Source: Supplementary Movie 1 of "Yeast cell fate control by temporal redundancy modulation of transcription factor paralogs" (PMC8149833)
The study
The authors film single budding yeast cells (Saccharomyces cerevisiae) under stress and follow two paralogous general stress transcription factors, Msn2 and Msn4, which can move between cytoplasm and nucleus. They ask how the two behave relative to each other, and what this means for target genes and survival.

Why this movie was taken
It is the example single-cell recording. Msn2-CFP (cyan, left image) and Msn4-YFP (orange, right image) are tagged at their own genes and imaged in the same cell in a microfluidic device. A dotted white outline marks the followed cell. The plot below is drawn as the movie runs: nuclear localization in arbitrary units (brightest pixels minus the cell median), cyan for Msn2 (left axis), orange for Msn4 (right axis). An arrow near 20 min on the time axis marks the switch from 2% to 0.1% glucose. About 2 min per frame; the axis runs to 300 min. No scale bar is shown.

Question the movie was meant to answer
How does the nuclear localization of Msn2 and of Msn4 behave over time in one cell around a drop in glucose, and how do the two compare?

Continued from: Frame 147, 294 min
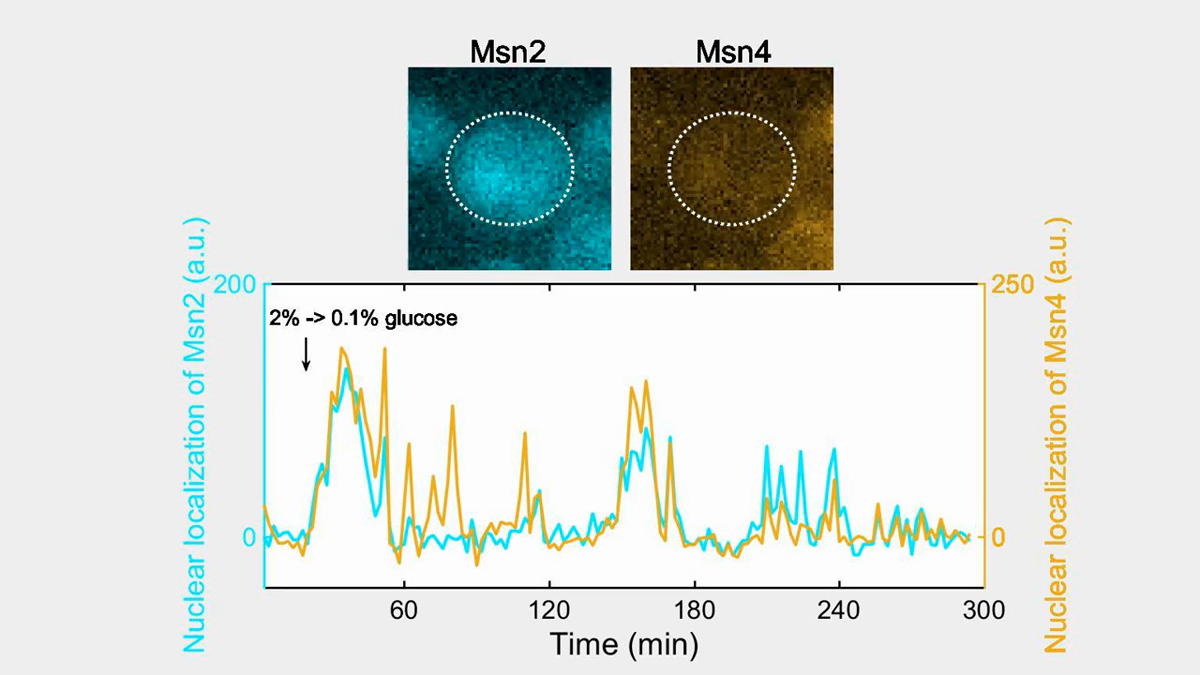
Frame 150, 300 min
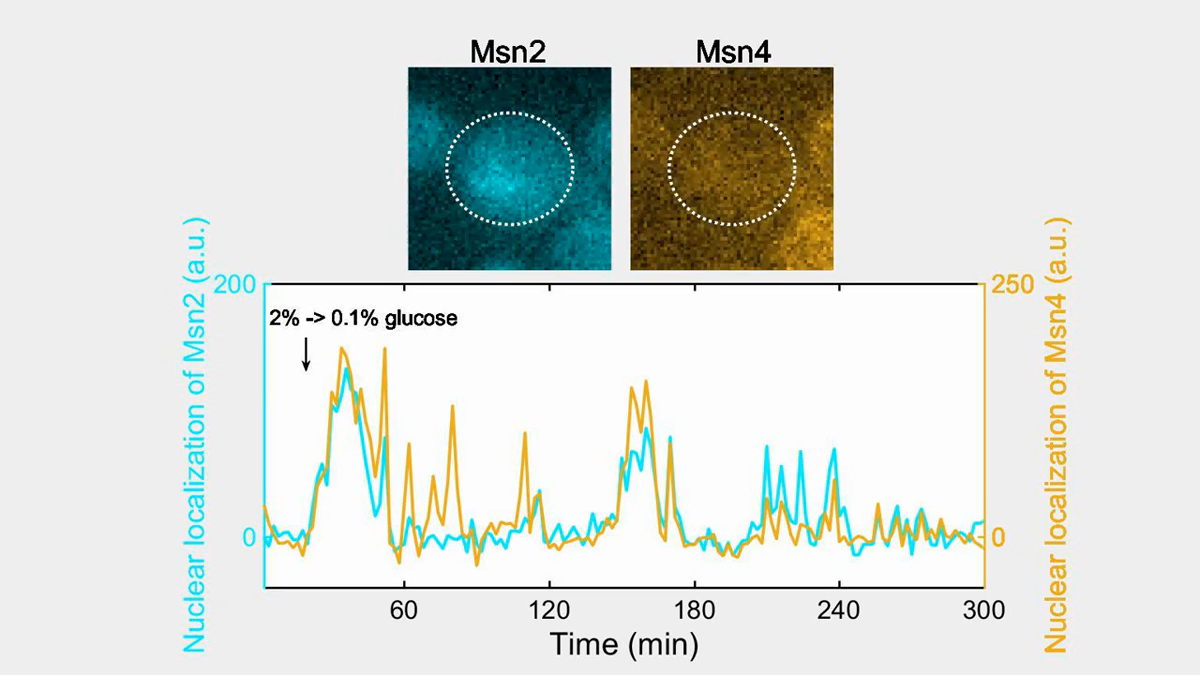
The cell ends the recording with both paralogues still cytoplasmic, so the quiet state seen at 290-294 min holds for another 6 min in 0.1% glucose, probably with enough PKA activity to keep export ahead of import. Msn2 is slightly denser on the side where it gathered before, most visibly at 300 min, but its score is only about 12. Msn4 shows no focus and its score drifts to about -10. Neither change exceeds earlier noise, and the movie stops before showing whether Msn2's patch would become a pulse.

Msn4 brightens along with its background, as display rescaling would predict. Two neighbours carry two to three times this cell's Msn4 signal but similar or slightly less Msn2, while a third matches it in both to within about a fifth. The balance between the paralogues thus differs from cell to cell, mainly through Msn4, in line with the noisy, inducible expression of Msn4 reported elsewhere (PMC6874299). This cell's low Msn4 is the simplest cause of its late Msn2 bias.

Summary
Msn2 and Msn4 are stored in the cytoplasm and act by moving into the nucleus. From other work, protein kinase A (PKA) keeps them out while glucose is ample, and lower PKA activity releases them. PKA is not measured here.

In 2% glucose the cell holds both factors diffuse. Within minutes of the drop to 0.1% near 20 min, it moves both into the nucleus. They peak together near 34-36 min, largely leave by 48 min, briefly return at 52 min and exit at 54 min.

From about 60 to 110 min the cell sends in brief pulses that are mostly Msn4 (62, 72, 80 and 110 min), while its total Msn4 signal rises by about half. Msn2 is absent at 72-80 min and joins weakly at 110 min. A joint entry follows from 150 to about 164 min, and a short joint pulse at 170 min. The cell's Msn4 signal then keeps falling, to about 40% of its maximum by the end, while Msn2 holds. Late pulses (210, 216, 224 and 238 min) bring in both, with low Msn4 scores. Both factors are cytoplasmic at 300 min, with glucose apparently still low.

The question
The movie answers this clearly for one cell and partly in general. Both paralogues enter the nucleus together after the glucose drop, then pulse irregularly. They share most large episodes (34-36, 150-164, 170 and 238 min), but Msn4 enters without Msn2 at 72-80 min. The opposite case, Msn2 with little Msn4 at 224 min, is weaker evidence: relative to the little Msn4 left, Msn4 is enriched at the same place. Their dynamics are therefore neither identical nor fully independent. The 150 min frame shows two overlapping foci, and the 80 min point of the trace shows the clearest divergence.

A shared signal plus differences in Msn4's amount and in each factor's response fits best. In other stimuli the two move with similar timing in single cells, while Msn4's nuclear level varies more between cells (PMC5047750). One cell cannot establish the mechanism or how common it is. Separate scales and fluorophores prevent comparison of absolute amounts. Target genes and survival are not shown.

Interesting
The bias in the scores switches from Msn4 before 120 min to Msn2 after 210 min. Much of this follows the Msn4 pool, which rises and then falls; from other work Msn4 expression is environmentally responsive and Msn2 stable (PMC6874299). Bleaching alone would not make Msn4 rise first, and a neighbour keeps its Msn4 late. In the authors' other budding yeast movie (0.05% glucose), a Msn4 peak near 108 min also precedes a Msn2 peak near 230 min, by which time Msn4 is faint. I am fairly sure the pool matters here, less sure what lowers it. Swapped fluorophores, bleaching controls and many cells would test this.

The cell launches a 14 min joint entry about 130 min after the switch, with no announced change in medium, while a neighbour's apparent nuclear signal appears and disappears out of step. Internal metabolic or cell-cycle changes could trigger it. Blue light can also drive Msn2, and less so Msn4, into the nucleus (PMC5376668, PMC3546054); the quiet 18 min before the switch argue against imaging light alone, but later sensitivity is untested. A PKA-activity reporter, a dye tracking the medium and a dose series of illumination would help.

Some exits take about one frame (54 min), whereas the exit ending the joint entry takes about 6 min. The cell outline stays sharp during the fast exits, so focus slips are unlikely, though nuclear movement is not excluded. Export or rephosphorylation rates may vary. Faster z-stacks with a nuclear marker, and export-deficient *msn5* cells, would test this.

